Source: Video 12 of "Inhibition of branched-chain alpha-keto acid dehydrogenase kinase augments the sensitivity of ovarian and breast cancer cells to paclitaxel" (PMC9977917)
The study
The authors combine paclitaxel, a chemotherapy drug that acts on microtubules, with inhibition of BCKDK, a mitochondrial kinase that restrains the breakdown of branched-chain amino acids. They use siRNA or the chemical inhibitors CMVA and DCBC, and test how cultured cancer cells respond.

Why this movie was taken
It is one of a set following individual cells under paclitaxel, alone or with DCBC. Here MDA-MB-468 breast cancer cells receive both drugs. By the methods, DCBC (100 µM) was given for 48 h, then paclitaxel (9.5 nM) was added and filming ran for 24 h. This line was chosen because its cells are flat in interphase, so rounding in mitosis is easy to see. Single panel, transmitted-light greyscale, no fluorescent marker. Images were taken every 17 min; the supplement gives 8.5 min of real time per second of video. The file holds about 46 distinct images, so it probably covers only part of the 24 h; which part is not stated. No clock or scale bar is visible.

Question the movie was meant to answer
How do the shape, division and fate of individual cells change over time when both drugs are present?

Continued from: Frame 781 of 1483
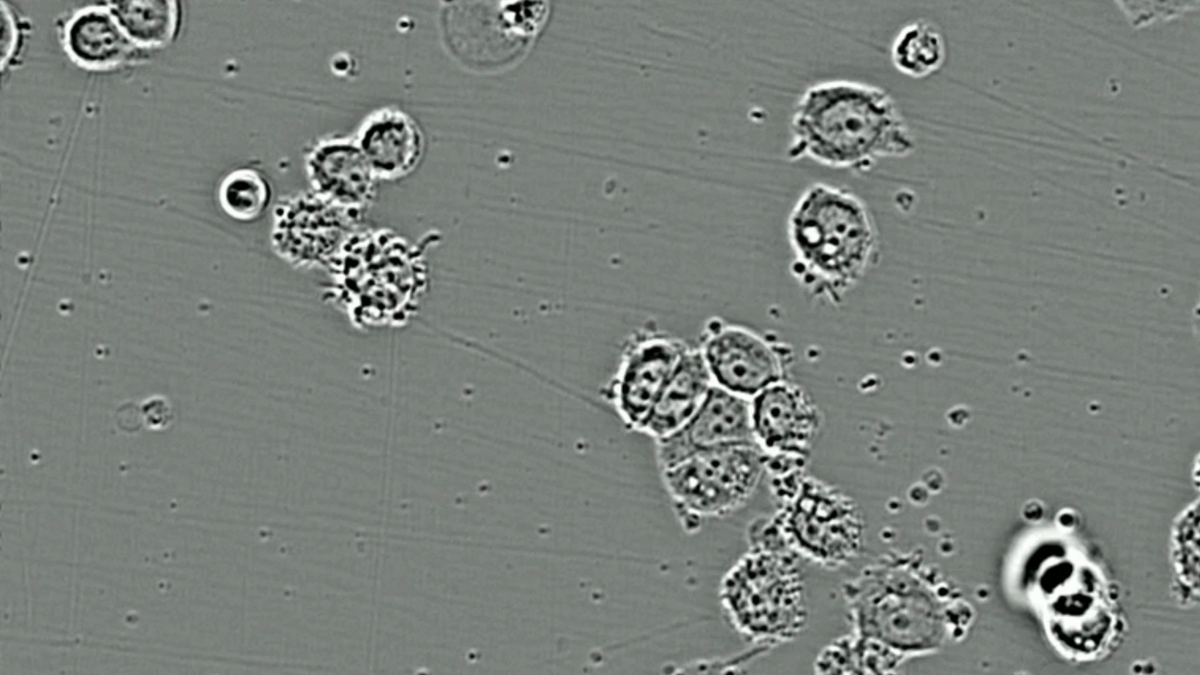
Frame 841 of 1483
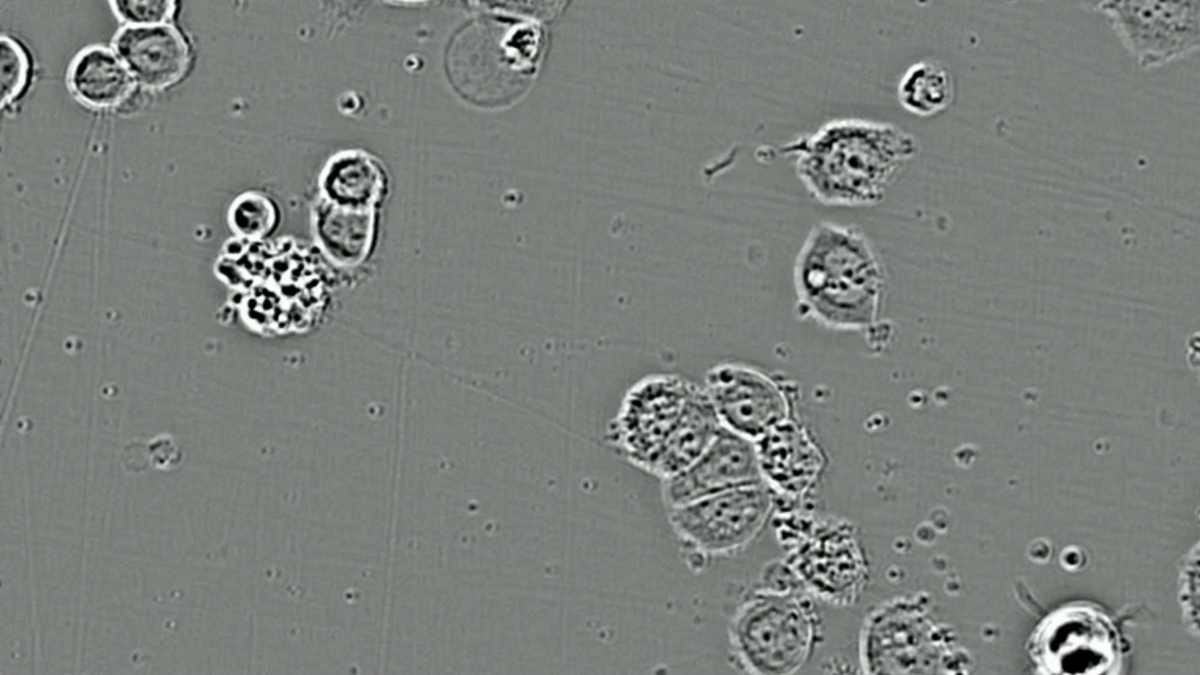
The contracted cell of the left cluster has not respread, and its surface has broken into large, bead-like blebs. It has probably merged in outline with its small coarse neighbour, since one lumpy mass remains beside the two upper cells and the flat cell's former place is bare. This suggests the adhesions have let go while myosin keeps squeezing a weakened cortex. Sustained, coarser blebbing makes apoptosis more likely than in the earlier reversible episodes, but fragmentation is not certain and no mitosis preceded it here. The upper pair has smoothed and regained a broad shared border.

At the bottom right, only one bright, rounded body is visible, with thin fibres at its sides like those retracting cells leave on the substrate. Overlap and the field edge hide its partners, so I cannot claim division, fusion or death.

Elsewhere remodelling stays reversible: the lower isolated cell and the cell below the island have flattened with nucleoli visible, while the island's left and right cells turned coarse.

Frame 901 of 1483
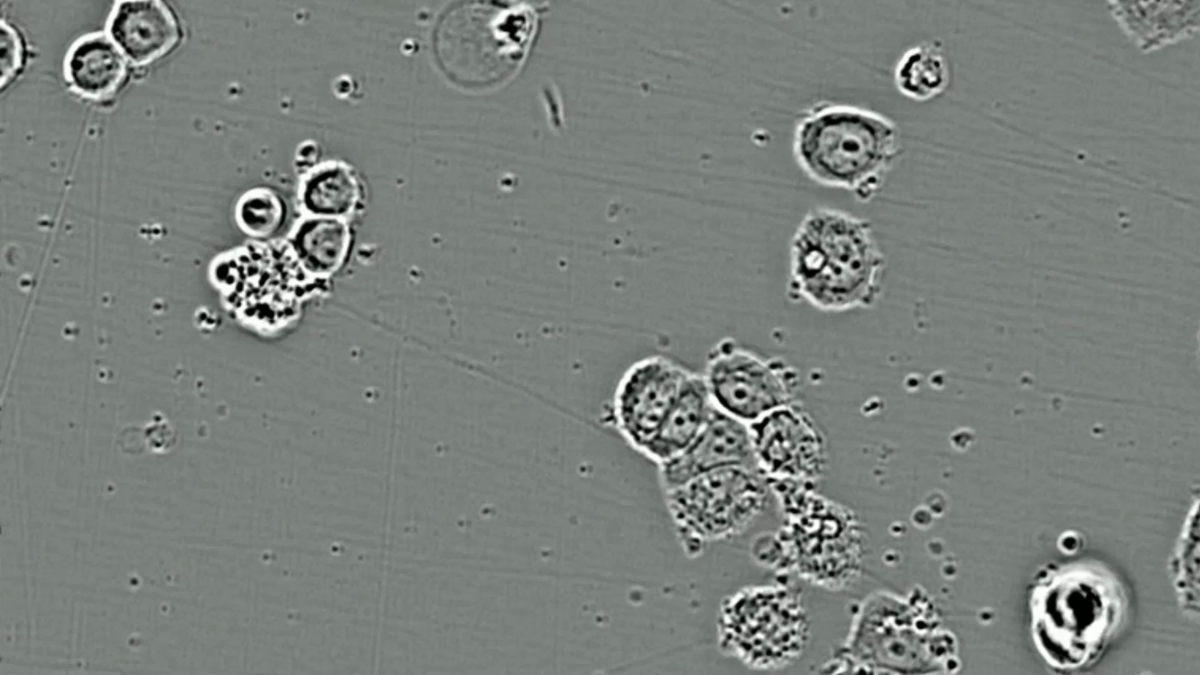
The dying cell of the left cluster is still not respreading: its mass has pulled in, its beads are finer and more tightly packed, and a few small bodies lie around it. This prolonged contraction strengthens apoptosis over reversible blebbing, although the mass holds together and the small bodies may be shed blebs or older debris. The upper pair beside it stays intact, each cell now smaller and more angular, with a narrower contact between them.

At the bottom right, the bright body has moved further into view and lost its side fibres, probably because its last attachments let go. Curved dark bands inside could be condensed chromatin or stacked cells, so neither metaphase nor cleavage can be called.

Elsewhere the reversible cycling continues. The upper isolated cell has withdrawn its points, exposing a large nucleus and nucleolus, while the lower one has coarsened. The island's left and right cells smooth as its lowest cell and the recently flattened cell below turn knobbly. Among these cells, roughening alone still does not predict death.

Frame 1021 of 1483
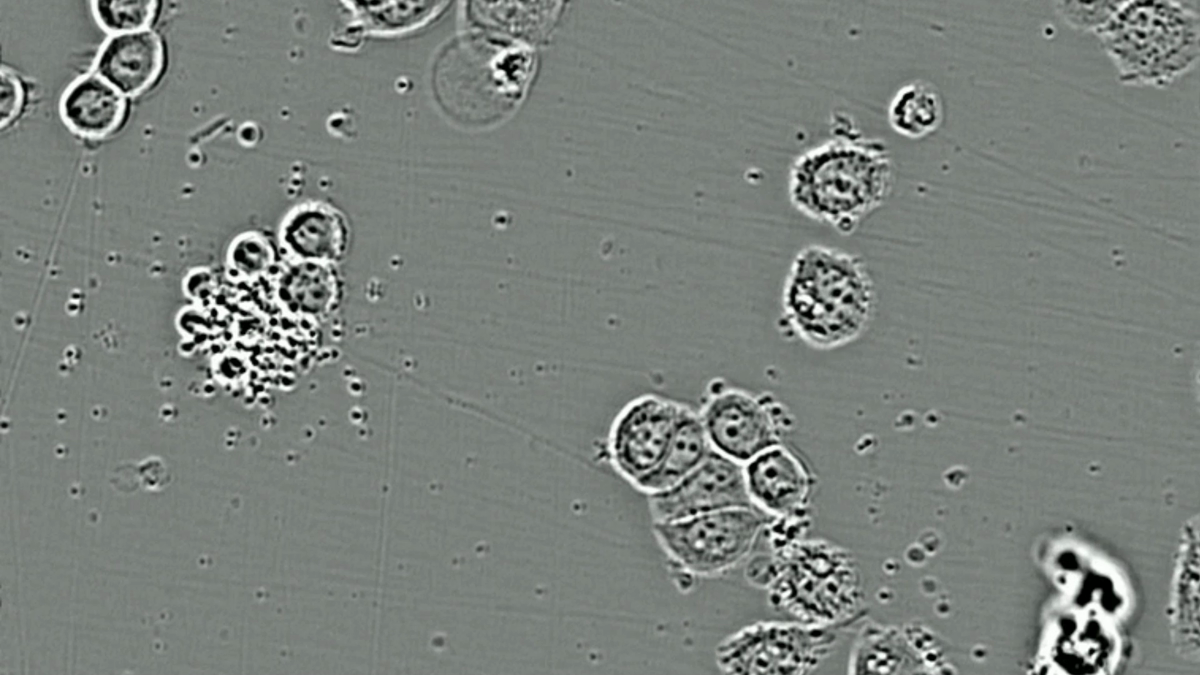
The dying cell of the left cluster has now fragmented. It first stayed compact, then within an image or two opened into a wide spread of beads and larger spheres, with many small bodies newly scattered around. This supports my apoptosis reading: probably caspases weakened the cytoskeleton while myosin tore the cell into apoptotic bodies, though late membrane rupture may contribute. The death followed contraction from a flat state, without visible mitotic rounding or cleavage. Its upper neighbours remain intact.

At the bottom right, the bright body unfolded into a chain of at least two refractile cells and a flatter granular one, so it was probably the earlier trio stacked, not one cell or a division. The chain then swung round and became irregular and pinched, suggesting weak attachment and possibly dying cells.

The island's lowest and right cells smoothed again, while the upper isolated cell coarsened. The lower isolated cell's large bright vacuole-like spot shrank into smaller ones, perhaps by emptying or splitting.

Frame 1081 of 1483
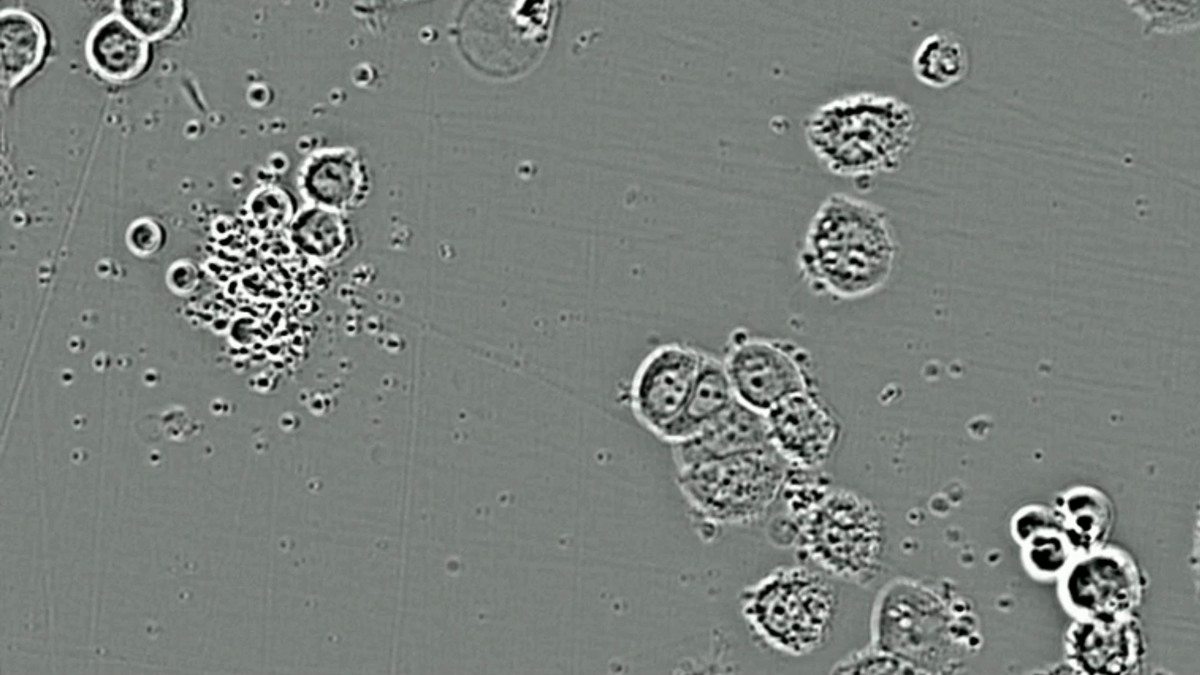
The upper rounded cell of the bottom-right chain has resolved, within one image step, from an irregular pinched body into three small refractile spheres clinging together beside a larger round cell. Their combined volume looks roughly like that of the larger cell, so they could come from one cell. Low-dose paclitaxel can produce multipolar spindles in other work, so cleavage into three after a prolonged rounded phase is plausible. This is the first division candidate here, but I saw neither a multipolar plate nor furrows, and apoptotic splitting fits too. Respreading with separate nuclei would favour division; further breakup would favour death. The coarse lower cell remains attached to the chain.

The fragmented cell of the left cluster has loosened further, its pieces finer and less refractile, probably losing contents as membranes fail, while its upper neighbours stay intact.

The island's right and lowest cells have coarsened again as its two leftmost cells stay smooth, and the lower isolated cell's bright vacuole-like spots have largely gone.

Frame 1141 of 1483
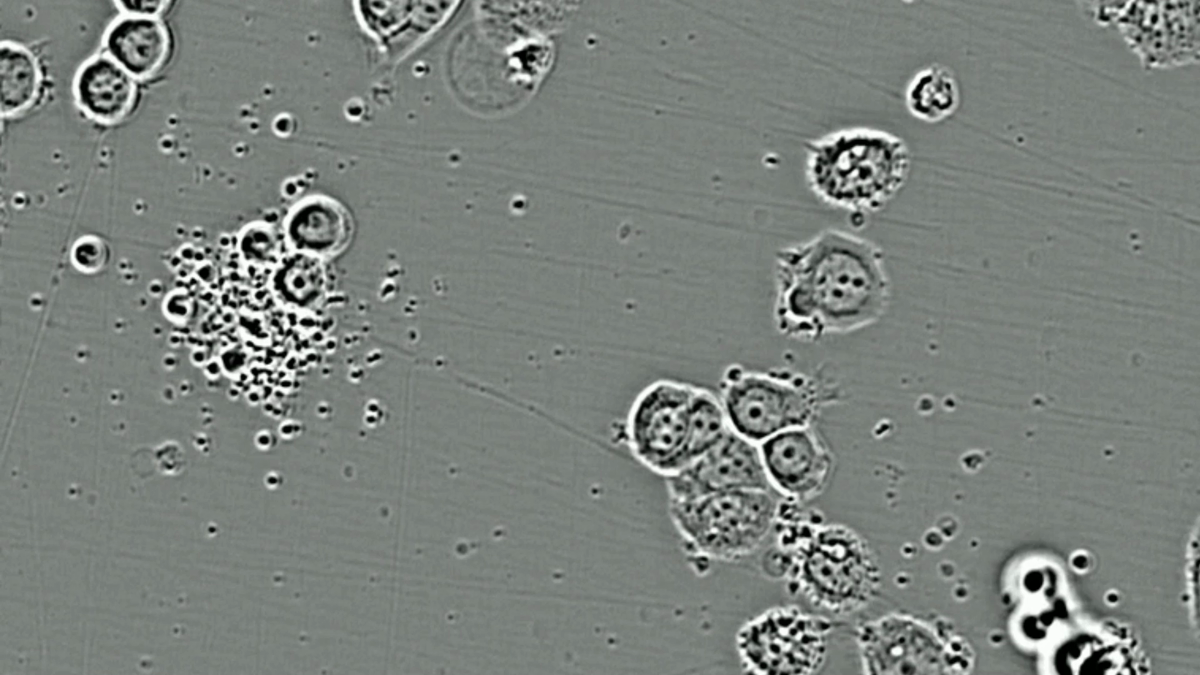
The rounded group at the bottom right has neither completed nor ruled out a division. The three small spheres have not respread, but only about 17 min have passed, which is early: in another movie of this set, a cell given both drugs divided in two and its slower daughter stayed rounded for at least 50 min. The spheres have drawn into a bright, overlapping stack with dense, dark contents above the larger rounded cell. As the chain swung away it uncovered two small dark-centred spheres that already lay there, so they are old debris and not evidence of apoptotic splitting. The stack is out of focus and partly off the field, so multipolar division and death both remain possible.

In the left cluster, the upper survivor has lost its angular, fringed margin and become a smooth, bright-rimmed sphere. That outline fits mitotic rounding better than the knobbly episodes did, but simple detachment fits too and no plate shows. The apoptotic remains beside it are spreading, and one loose sphere has drifted away.

The lower isolated cell has respread, revealing a large nucleus with three nucleoli and leaving a beaded edge, while the upper one has drawn in around bright vacuole-like spots. The island's right and lowest cells have smoothed again, so reversible interphase remodelling continues.

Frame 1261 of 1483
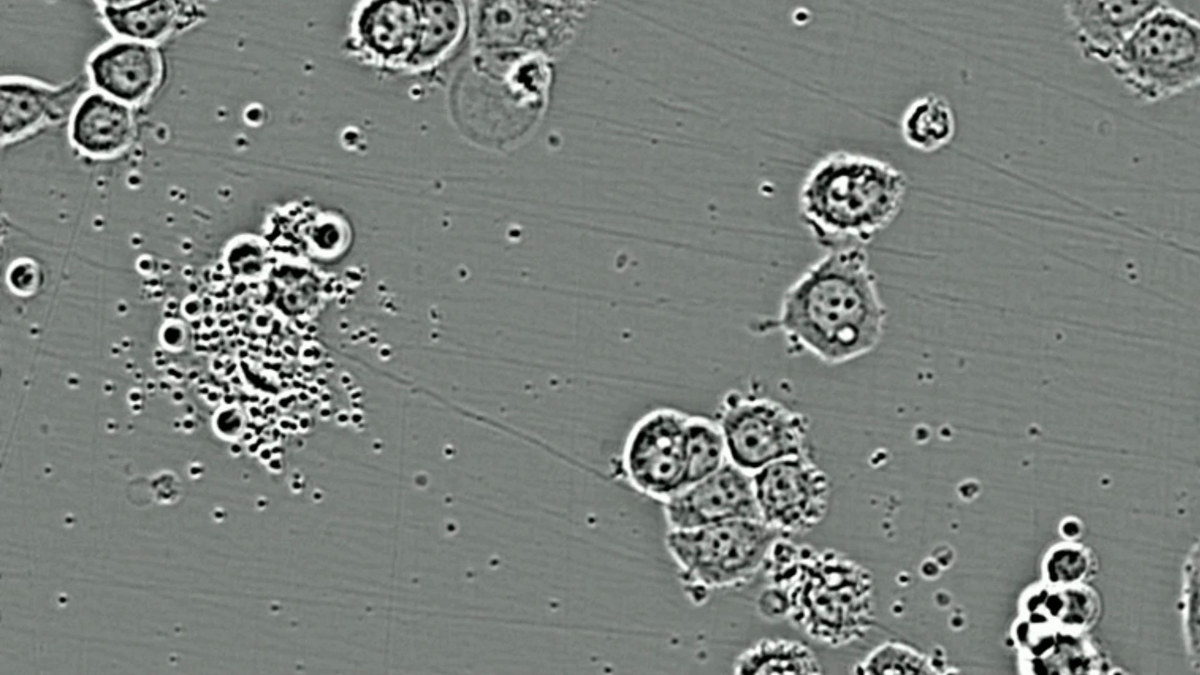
A second cell in the left cluster is now dying. The upper survivor, a smooth sphere in the previous note, first broke into coarse lobes around dense, dark material, then into a patch of small beads beside one smooth, dark-centred sphere. This looks like apoptotic fragmentation, and the dense material may be condensed chromatin. I had favoured mitotic rounding, but detachment before death now fits better; brief mitosis followed by death remains possible, since no plate or furrow showed. Its lower neighbour flattened, then turned coarse and less distinct among the debris, so its fate is open.

At the bottom right, the stack has separated into unequal bodies that no longer look alike. Some keep dense, dark cores, as dying fragments would. At least one beside them is paler and textured, with a low rim and, for one image, fine fibres near it, as if a live cell were holding the substrate. Overlap prevents me tracing each body to the three spheres, and no flat daughter has appeared, so unequal division and apoptotic splitting stay open.

Elsewhere cells are still remodelling. The lower isolated cell withdrew its beaded edge, became angular and extended a tip toward its upper neighbour, while the island's right cells coarsened. A rounded cell at the far upper left stretched toward its neighbour, showing that rounding there was reversible.

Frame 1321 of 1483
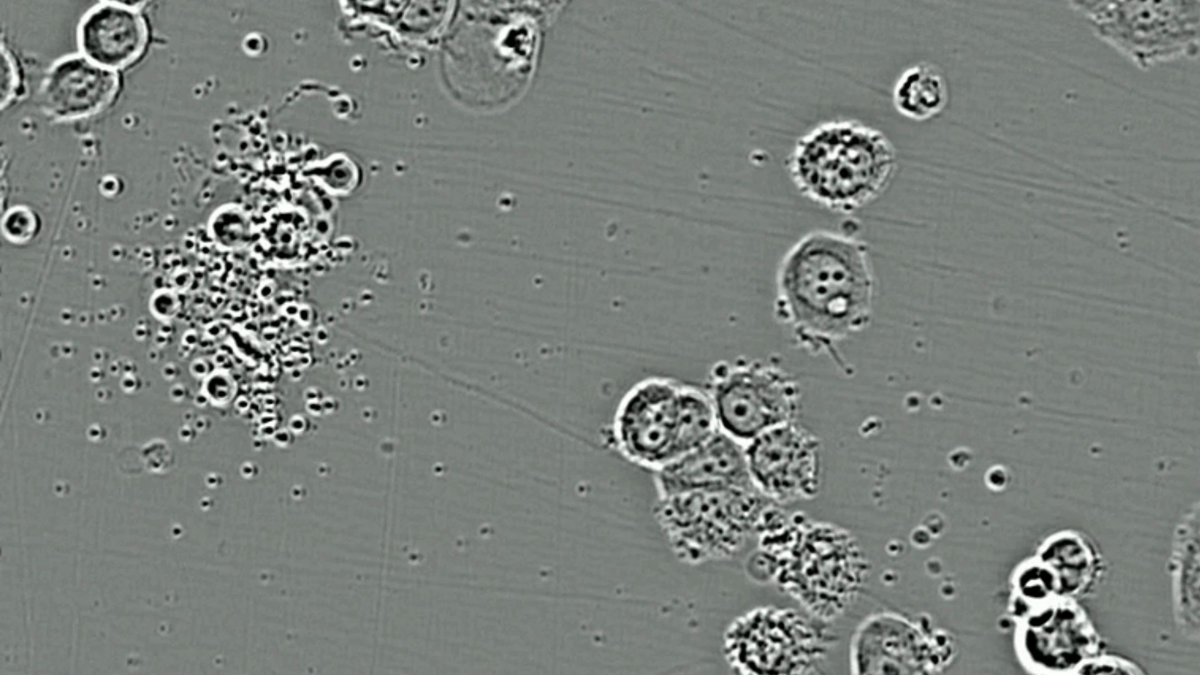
The second dying cell of the left cluster is breaking up further. Its compact bead patch has opened into loose pieces, and the smooth dark-centred sphere now hangs from a narrow neck. A curved, beaded string runs out to a small sphere that was already lying there, so the string may be stuck to old debris. Apoptotic monocytes shed fragments from similar beaded protrusions, but these were not found in two epithelial lines (PMC4490561), so a torn retraction fibre is at least as likely. The neighbour whose fate was open has become a coarse, blebbed body with a pale blister at its side, so it is probably dying too. If so, the whole cluster is being lost without a visible division.

At the bottom right, one body is now larger, paler and textured, with only short strands inside, while a smaller one beside it keeps its dense, dark core. This difference argues against all of them being dying fragments, though none has respread flat as a daughter and rearranging overlaps make them hard to follow.

Elsewhere remodelling continues. The lower isolated cell withdrew its upper tip and corners, leaving a thin fibre below but keeping its nucleoli; the upper one rounded and coarsened, as did the island's lowest cell. At the far upper left, the stretched cell withdrew from its neighbour, so that contact was transient.

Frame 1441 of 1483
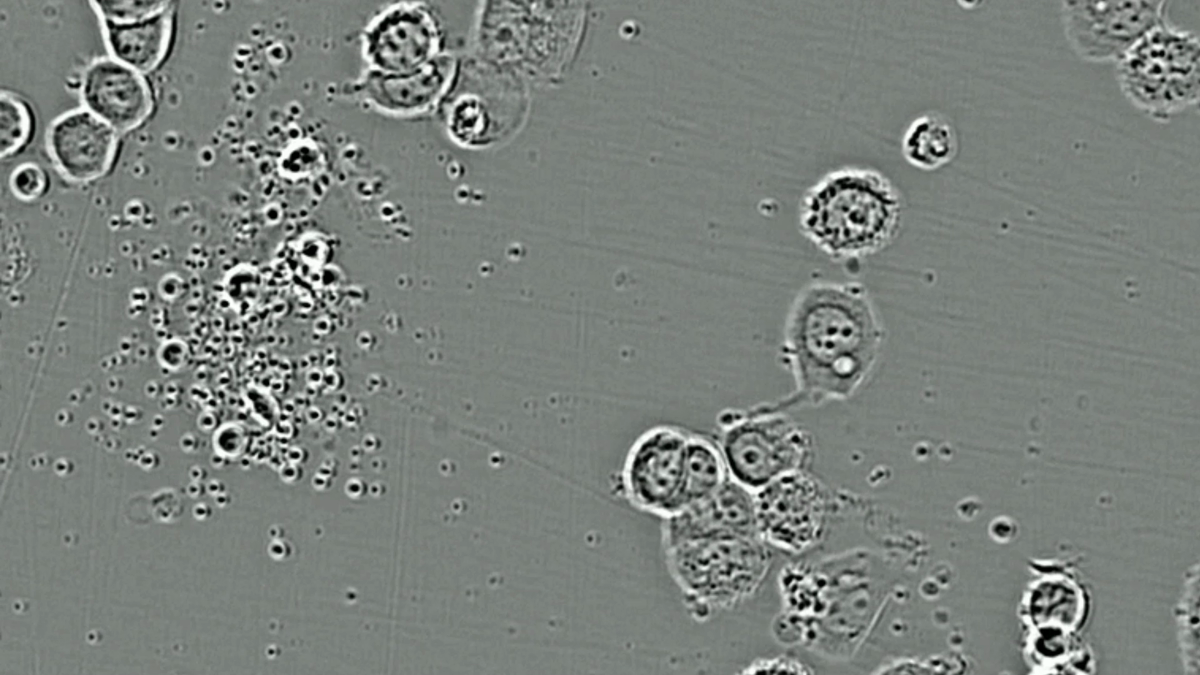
The last cell of the left cluster has now fragmented. Its coarse body and pale blister broke into separate pieces within one image step, confirming that it was dying and that this cluster was lost without a visible division. The necked sphere has given way to a compact, dark-cored body, and the beads have spread further, probably as adhesion and membrane links fail.

Below the central island, the long-spiky cell has flattened abruptly into a broad, faint sheet with a straight fibre at one side; the beaded clump on its other side was already there. Respreading fits its earlier cycles, but no clear nucleus shows, so membrane collapse in death is possible.

The lower isolated cell first reached toward its upper neighbour, then sent a process to the island, so it still remodels adhesions. In the ballooned cell, the refractile core has moved to the opposite side of the disc, probably because little cytoskeleton anchors it, which supports death.

At the bottom right, the paler body stretched into an angular, elongated shape, and in the next image a round, textured body occupied the top of the stack. If these are the same cell, it is alive and can still grip and contract, but it has not respread as a flat daughter. The smaller body below keeps its dense, dark core.

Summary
These MDA-MB-468 cells stay flat by balancing adhesion against actomyosin tension. Paclitaxel disturbs the microtubules they need for mitosis, while DCBC should favour branched-chain amino acid breakdown. The file holds 25 distinct images; at 17 min each it covers about 7 h, and its start relative to paclitaxel is unknown. Throughout, isolated and island cells cycled independently between flat and knobbly states, usually keeping nucleoli, so they were probably in interphase. By about 2 h (frames 421–481), two bottom-right cells had rounded strongly. They stayed rounded, and one apparently became three small spheres at about 5 h (1081); no flat daughters followed in the remaining 1.7 h, although one paler body there later changed shape like a live cell (1381). In the left cluster, the flat cell marked by the authors contracted at about 3.7 h (781), blebbed persistently and fragmented by about 4.8 h (1021), taking a neighbour's outline with it. The two survivors fragmented by about 6 and 6.5 h (1261, 1381), probably by apoptosis. The central island persisted, and the ballooned cell never recovered.

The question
The movie answers this partly. Shape is clearest: most cells repeatedly roughen and recover (481, 781, 1081), so roughening alone does not predict death. Fate differs between neighbours: the left cluster is lost (781, 1021–1081, 1261–1441), while the island and lower isolated cell persist. The supplement presents this movie as cell fragmentation ("lysis"); contraction, sustained blebbing and break-up into bodies make apoptosis likely, but no marker proves it. I saw no confirmed division. The bottom-right cells show prolonged rounding, perhaps mitotic arrest, and the three spheres could be multipolar cleavage or apoptotic splitting. The first left-cluster death came from a flat state, so visible mitotic rounding is not required. In the set's paclitaxel-only movie, a cell in a cluster also roughened and broke into beads within about an hour without first rounding up smoothly, so this kind of death does not need DCBC. Single examples cannot show whether DCBC makes it commoner, so synergy is not tested here.

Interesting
First, interphase cells cycle between smooth and knobbly surfaces, out of step with their neighbours. This could be pulsed Rho-driven contraction with reversible blebbing. Other cells roughen under paclitaxel alone too, so DCBC is not required. I am confident of the cycling, not the cause. Compare untreated and single-drug cells carrying actin and myosin reporters, and add a ROCK inhibitor.

Second, deaths cluster: the left group is lost within about 3 h of its first contraction, while the island survives. Neighbours might share a lineage or state, or dying cells might weaken contacts or release harmful signals; chance is possible too. In the paclitaxel-only movie, several neighbours of the fragmented cell were still intact 2 h later, so such loss is not inevitable. The first to die may have been binucleate, suggesting an earlier failed division. Confidence is low. Track lineages with a histone label and caspase reporter, and test spatial clustering across many fields.

Third, bright vacuole-like spots grow, shrink and return in the lower isolated cell (781, 1081, 1441). They could be macropinosomes, swollen lysosomes or lipid droplets. Similar, often larger spots appear under paclitaxel alone, so they need not reflect DCBC's effect on metabolism. The change is clear, the identity unknown. Test with dextran uptake, LysoTracker and a lipid dye, with and without DCBC. If DCBC is the compound also called BT2, it can uncouple mitochondria independently of BCKDK (PMC10461965), so any effect should be checked with BCKDK siRNA.

